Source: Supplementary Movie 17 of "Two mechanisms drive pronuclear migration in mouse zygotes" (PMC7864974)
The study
The authors inject mRNAs for fluorescent markers into mouse eggs, fertilise them in vitro and film the living zygotes, to ask how the male and female pronuclei move from the periphery to the cell centre and what the actin and microtubule cytoskeletons do in this.

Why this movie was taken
It looks closely at microtubules near the cell surface during the pronuclear stage. The zygote expresses EMTB-mClover, the microtubule-binding domain of MAP7/Ensconsin fused to a fluorescent protein (white = microtubules); no drug treatment is stated. Single panel, a magnified region of one zygote, Airyscan super-resolution; the matching figure is a projection of three sections 1.5 µm apart. The printed clock runs from -40 to 105 min over 30 frames, so about 5 min per frame. In the matching figure 0 min is about 5.5 h after insemination; the movie probably uses the same zero. Scale bar 10 µm.

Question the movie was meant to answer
How do individual microtubules near the cell surface behave over time, in length, shape and position?

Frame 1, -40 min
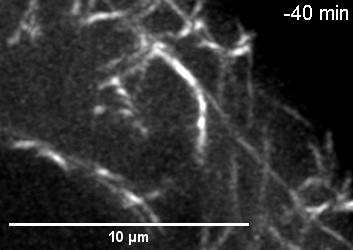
This is the cortex of a mouse zygote, probably near 5 h after insemination, when pronuclei form at the periphery before moving to the centre. Rodent zygotes degrade the sperm centrosome that organises a large aster in many other species and use several acentriolar organising centres instead (PMC8563290), so microtubules arise from dispersed sites and form a loose network. Tubulin dimers add and leave mainly at plus ends, while motors, crosslinkers and actin-driven forces can slide, bundle or bend the polymers. EMTB-mClover binds along the lattice, so it reports where polymer lies and how densely it is packed, but not polarity. The movie asks whether these peripheral microtubules grow, shrink, buckle or get carried along.

At this moment the cortical network is sparse and mixed. Thin, faint filaments, perhaps single microtubules, run several micrometres beneath the surface and cross one another. One much brighter, curved filament about 5 µm long starts at a junction of several filaments and ends free in the cytoplasm; its intensity suggests a bundle. Deeper in, more microtubules lie along the rounded edge of a dark region that excludes them. Without a chromatin marker this could be a pronucleus, another rounded inclusion or the organelle-rich, microtubule-poor interior seen in other zygotes of this study. Short segments and spots between may be filaments crossing the thin imaged volume. One frame cannot tell whether the bend reflects force or growth along a curved path.

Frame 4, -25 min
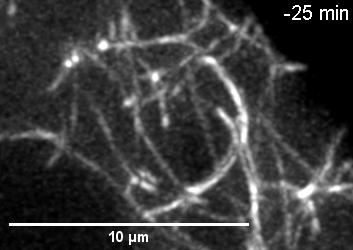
The peripheral network is being rebuilt around a few persistent bundles. The bright curved filament stays recognisable for 15 min, while many thin neighbours change between successive 5-min frames. It briefly resolves into two staggered, overlapping strands, supporting the earlier reading of a bundle, although displacement between imaged sections could also offset its parts. The bundle's upper end shifts about 2 µm, but the cell edge itself moves outward by about 1 µm, so the bundle comes only about 0.5–0.8 µm closer to the surface. Whole-cell drift therefore explains much of the motion, and transport of the bundle itself is uncertain.

A second filament, spanning from the dark region's edge, brightens and meets the bundle's lower end by -30 min. By -25 min this filament is strongly arched, with a free, hooked tip beside the bundle, and the bundle continues past the contact, reaching at least 8 µm. Plus-end growth could easily add this length, but sliding, joining of polymers or tilting into the thin imaged volume would look similar. The arch probably reflects compression or drag against its neighbours. More thin microtubules now cross the cytoplasm between this edge and the cortex, consistent with new growth or with filaments entering the volume.

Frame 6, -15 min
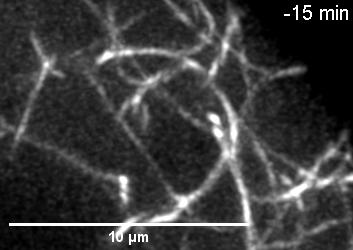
The network turns over around a few durable bundles, and these shift and re-align while keeping some of their bends. The arched filament keeps its hook: the short limb that turned back beside the long bundle at -25 min lies in the same place at -20 and -15 min, now as two bright spots. This probably shows the hooked tip tilting through separate sections rather than breaking or springing straight. The filament's two offset segments line up into one smoother strand, which by -15 min reaches farther along the dark region's edge, through sliding, growth or sideways dragging. A bend that lasts at least 10 min while neighbouring thin filaments come and go is probably held by its contacts. The contact with the long bundle persists too, so a crosslink is plausible, although crossing at different depths could look the same.

The long bundle loses its bright upper end, yet by -15 min adjoins filaments near the cortex; shortening or tilting followed by realignment could explain this.

Several thin microtubules disappear from the cytoplasm between the dark region and cortex, so the earlier increase there was not sustained. They may have depolymerised or left the volume.

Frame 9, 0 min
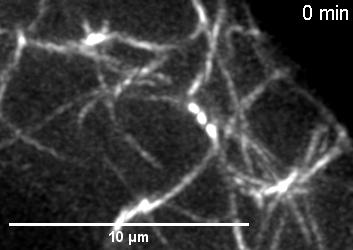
The peripheral microtubules are swapping partners: the two long bundles separate while another contact forms and a cortical focus fans out. The long bundle stays arched at -10 min, straightens and fades above its crossing by -5 min, and at 0 min is missing there, leaving only separate upper and lower segments. It may have been severed, depolymerised or tilted out of the volume; the lost contact weakens the earlier idea of a lasting crosslink.

The arched filament persists, and so does its hook even without the long bundle beside it. Its tip now shows three spots about 0.6 µm apart, matching the three projected sections, which strengthens the view that it runs steeply in depth. A second steep filament shifts about 1 µm after -10 min to meet this bundle, leaving a bright swelling, probably by sideways transport and overlap.

Near the surface, more filaments radiate from a bright node, one strand reaching the cortex. It could be an acentriolar organising centre or a crosslinked crossing; no marker distinguishes them.

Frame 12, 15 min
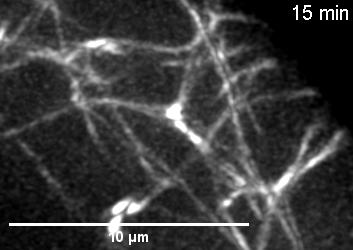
The network keeps breaking and remaking its contacts, while microtubules between the cortical node and the deeper cytoplasm line up into longer tracks. A strand links the arched filament to the long bundle's lower segment again at 5 and 10 min, so the gap at 0 min was probably tilting out of the volume or rapid regrowth rather than lasting severing. By 15 min this link is lost again, and the arched filament has faded along its middle. Its lower end has become three close spots, so tilting in depth probably contributes, though depolymerisation is possible.

The spotted upper end persists, now meeting two other strands in a brighter junction, perhaps crosslinked. Nearby, a strand extends and straightens into a nearly 9 µm track ending at the node, through growth, sliding or alignment of separate polymers. A filament along the surface disappears, while several others now point toward the cortex. The node itself persists, supporting a stable focus but not showing nucleation.

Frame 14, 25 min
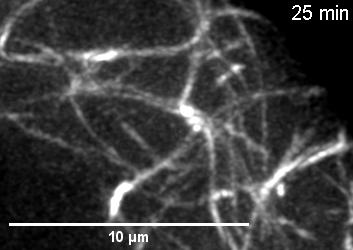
The peripheral network reconnects around the junction and remodels elsewhere within single 5-min steps. The arched filament's faded middle returns as a faint strand by 20 min and a clearer one at 25 min, about 5 µm long. Its lower three spots merge into one bright, bent stretch. Both changes favour tilting in depth over depolymerisation at 15 min, though regrowth remains possible.

The nearly 9 µm track is already gone as one line by 20 min, leaving thinner filaments, so its alignment was temporary. Meanwhile a strand runs from the junction into the neighbouring cytoplasm; straight at first, it bows near the junction by 25 min. Compression, drag or displacement of the junction, which moves about 0.5 µm, could bend it.

The node keeps its position, but one of its two cortical arms becomes faint while the other, showing two parallel strands, bows and turns at its tip beside the surface. This suggests bending against the cortex, although deflection or sliding along it would look similar.

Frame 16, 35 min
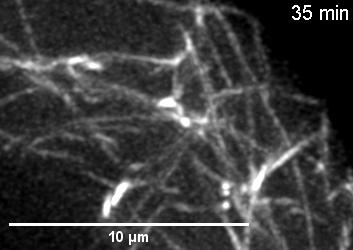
The arched bundle loosens while microtubules beneath the surface form straighter, longer tracks. At 30 min the arched bundle opens into roughly parallel strands between the junction and its bright lower end. By 35 min only faint threads remain, and that end shows two offset pieces. Splaying before fading suggests lost crosslinking or sliding, though depolymerisation or tilting is possible.

The junction also draws out, from a compact cluster into separated spots and then a zigzag, so it is a changeable crossing rather than a rigid hub. The bowed strand below it is lost as one line.

The node keeps its cortical arm, which straightens, fitting released bending, although the node itself moves about 0.8 µm deeper from 25 min. Thin filaments now run nearly parallel beneath the surface, one about 7 µm long and crossing that arm, through growth or realignment.

Thin filaments spread through the cytoplasm beside the dark region and along its border, but its darkest part still lacks filaments and is no brighter than before. It therefore still excludes microtubules, whatever structure it is.

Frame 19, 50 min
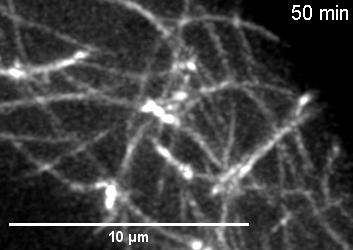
The focus beneath the surface is being drawn out into a long, straight bundle. The compact node and its cortical arm, together nearly 4 µm long at 35 min, form a straight bundle of nearly 6 µm by 50 min, most of the lengthening coming after 45 min. Its inner end moves about 1.6 µm deeper, while its outer end, already within about 0.5 µm of the surface at 35 min, lies at the cortex at 50 min. From 45 min it shows parallel, staggered strands, so sliding apart is plausible, although growth or tilting into the volume could lengthen it too. The earlier reading of the node as a stable focus now looks weaker.

The junction gathers into a compact cluster by 40 min, with filaments fanning out from it, then stretches again. A clear strand again links it toward the arched bundle's lower end, so the earlier fading was probably not lasting depolymerisation. The nearby steep filament's three spots give way to two, then to an oblique strand, fitting tilt toward the imaging plane.

On the far side of the junction from the arched bundle, another long bundle that ran toward the surface loses that connection by 50 min, leaving only faint strands there.

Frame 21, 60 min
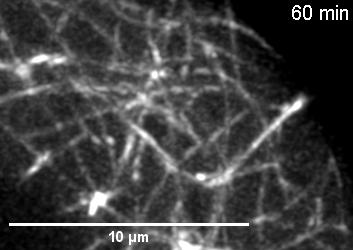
The subcortical bundle joins a neighbouring strand, turning two separate tracks into one bent path from the cortex into the deeper cytoplasm. At 50 min the oblique strand below the junction ended just short of the bundle's inner end, with only a faint link. It meets that end as a beaded line by 55 min, and by 60 min the two form an almost continuous V, roughly 9 µm long. Its upper stretch becomes smooth, fitting the earlier idea of tilt toward the imaging plane, and the bundle's inner end curves into the contact. Lateral capture by crosslinkers or motors is plausible, though overlap of separate polymers would look similar. The cortical end stays put, while the bundle's parallel strands close into a narrower line, perhaps by zippering.

The junction stays compact through 55 min, then disperses into thin, crossing filaments within 5 min, again behaving as a temporary crossing. In contrast, the arched bundle's lower end persists, shifts about 0.5 µm and gains radiating strands, which could be captured or nucleated there.

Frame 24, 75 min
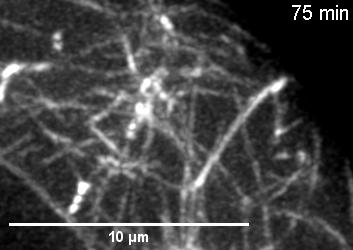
The V-shaped path weakens unequally: its subcortical bundle stays bright while the inner arm thins and kinks, so the two are probably separate polymers that happen to meet. At 65 min the V is still continuous, but the inner arm bends sharply near the junction. By 70 min its lower half is only a thin strand, and the bundle's hooked inner end has straightened. At 75 min that strand is fainter but still reaches the bundle, so the contact is reduced rather than clearly lost. The kink persists to 75 min, fitting buckling, though two strands meeting at an angle would look similar. Depolymerisation or tilting could explain the thinning.

The subcortical bundle loosens into staggered strands, then closes by 75 min into one gently curved line of nearly 6 µm. Its cortical end shifts about 1 µm along the surface while staying within about 0.3 µm of it, so it keeps its cortical contact without being firmly anchored, although cell drift may contribute.

Short filaments now radiate from a new focus on the thinned arm, through nucleation or crossing. The junction regathers as bright spots, and the arched bundle's lower end becomes three spots again, supporting tilt in depth.

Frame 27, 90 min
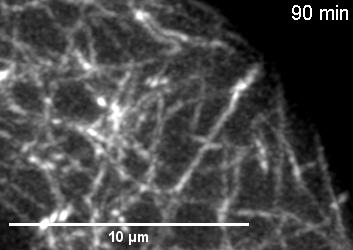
The subcortical bundle loses its clear link to the deeper network but survives as a track of its own, still touching the cortex. At 80 min it lies straight, and a thin curved strand, brighter than at 75 min, connects its inner end to the inner arm. By 85 min that link is broken and the bundle has loosened and dimmed. At 90 min the bundle is again a straight line of about 6 µm, more consistent with tilting or re-bundling than disassembly and complete regrowth, and only a faint strand approaches its inner end.

The short-filament focus is gone by 80 min, favouring a transient crossing. The junction is compact and aster-like at 80 min, but has spread by 90 min, while the inner arm becomes staggered pieces.

Beneath the surface, paired strands now follow a wavy path of about 4 µm, perhaps buckled. The main bundle, junction and arched bundle shift roughly 1 µm in broadly the same direction, but the cell edge recedes by only about 0.3 µm. Whole-cell drift therefore probably explains part of this displacement, and the network may be moving within the cytoplasm too. Meanwhile the once-dark region has become much brighter and now contains filaments, so it no longer looks like a region that excludes microtubules; they may be spreading into it, or a different depth may now be in view.

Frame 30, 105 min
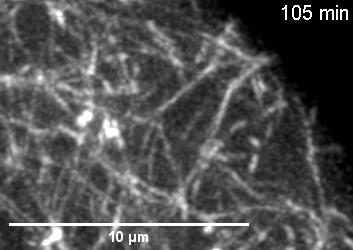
The subcortical bundle bends and rejoins the inner arm, rebuilding the V-shaped path after its break. At 95 min the bundle opens into parallel strands; by 100 min it curves and meets a straight, brighter inner arm. At 105 min the bundle has a bend near the cortex and a swelling midway, while the arm loosens into staggered strands. Its ends lie about 6 µm apart at 95 min and nearly 7 µm apart at 105 min, so it bends without shortening; sideways pulling, growth or strand sliding fits better than simple end-to-end compression.

The wavy subcortical pair straightens by 95 min, weakening the idea of lasting buckling, then breaks up. By 100 min another straight track, about 5 µm long, runs inward from the surface; by 105 min a strand links its outer part to the bundle's cortical end.

The junction's filaments form a loop, perhaps around an organelle, before two bright clusters appear. Overall, durable bundles bend and exchange partners within a rapidly changing network, though the thin volume cannot separate turnover from movement in depth.

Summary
The zygote keeps a cortical microtubule network with no single lasting organising centre in this region. Durable bundles, shown by EMTB-mClover, bend, shift and exchange contacts among thinner filaments that change between 5-min frames. At -40 min the network is sparse, with one curved bundle beneath the surface and others along a dark rounded region, either a pronucleus or another microtubule-poor area. A second bundle forms an arch with a hooked tip by -25 min and is still hooked at 0 min. By 0 min a bright subcortical node fans out filaments and sends an arm to the cortex. Between 35 and 50 min node and arm become one straight bundle of nearly 6 µm, whose outer end stays beside the cell surface to 105 min. That bundle meets a deeper strand, forming a V by 60 min. The link thins by 75 min, breaks at 85 min and is clear again by 100–105 min. Deeper junctions gather and disperse throughout. The dark region still excludes filaments at 50 min, then fills from about 65 min. Growth, shrinkage, motor-driven sliding and crosslinking probably all contribute, but none was tested here.

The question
The movie answers partly. Peripheral microtubules change in length, shape and position within minutes, while some bundles remain recognisable for over an hour and one keeps contact with the cortex for nearly an hour. Shape is clearest: the early bundle curves at -40 min, and the subcortical bundle is straight at 60 min and bent at 105 min. Position also changes: bundle ends move by about 1–2 µm, but the cell edge itself moves outward by about 1 µm from -40 to -25 min and later back, so drift explains part. Apparent length changes, as from 35 to 50 min, but growth, sliding and tilting look alike. Spot rows at 0 and 35 min suggest filaments running steeply through separate sections. Many bright lines are probably bundles, so single-microtubule dynamics remain unresolved at 5-min intervals.

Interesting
First, the mesh becomes denser in two steps. The fraction of the cytoplasm covered by filaments rises from about 6% at -40 min to 15% by 45 min, then levels off. The diffuse signal between them instead stays flat until about 40 min and nearly doubles by 105 min. The cell may first build more resolvable polymer; the later rise could be out-of-focus filaments, accumulating reporter or a changed plane. In another zygote of this study the signal more than triples over 7 h, so accumulation is plausible. EMTB stabilisation is also possible, since full-length ensconsin stabilises microtubules (PMC5778756). Full-volume imaging and tubulin staining of uninjected zygotes at matched times would test this.

Second, the subcortical bundle keeps meeting what looks like the same deeper strand at its inner end, from 55 to 80 min and, after a break at 85 min, again by 100–105 min. Crosslinkers or motors may hold and recapture it. I am moderately sure the contact returns, less sure it is physical. Fast three-dimensional imaging, laser cutting of one arm and dynein or kinesin inhibition would help.

Third, filaments radiate from bright foci, such as the node at 0 min and the arched bundle's lower end at 55–60 min. These could be acentriolar nucleation sites or crosslinked crossings. An untreated zygote in this study keeps a large, many-armed aster for 90 min; the node here has fewer arms and is drawn out into a bundle, which favours a crossing there. EB3 comets, γ-tubulin or CAMSAP3 labelling and cold-regrowth assays would distinguish them.

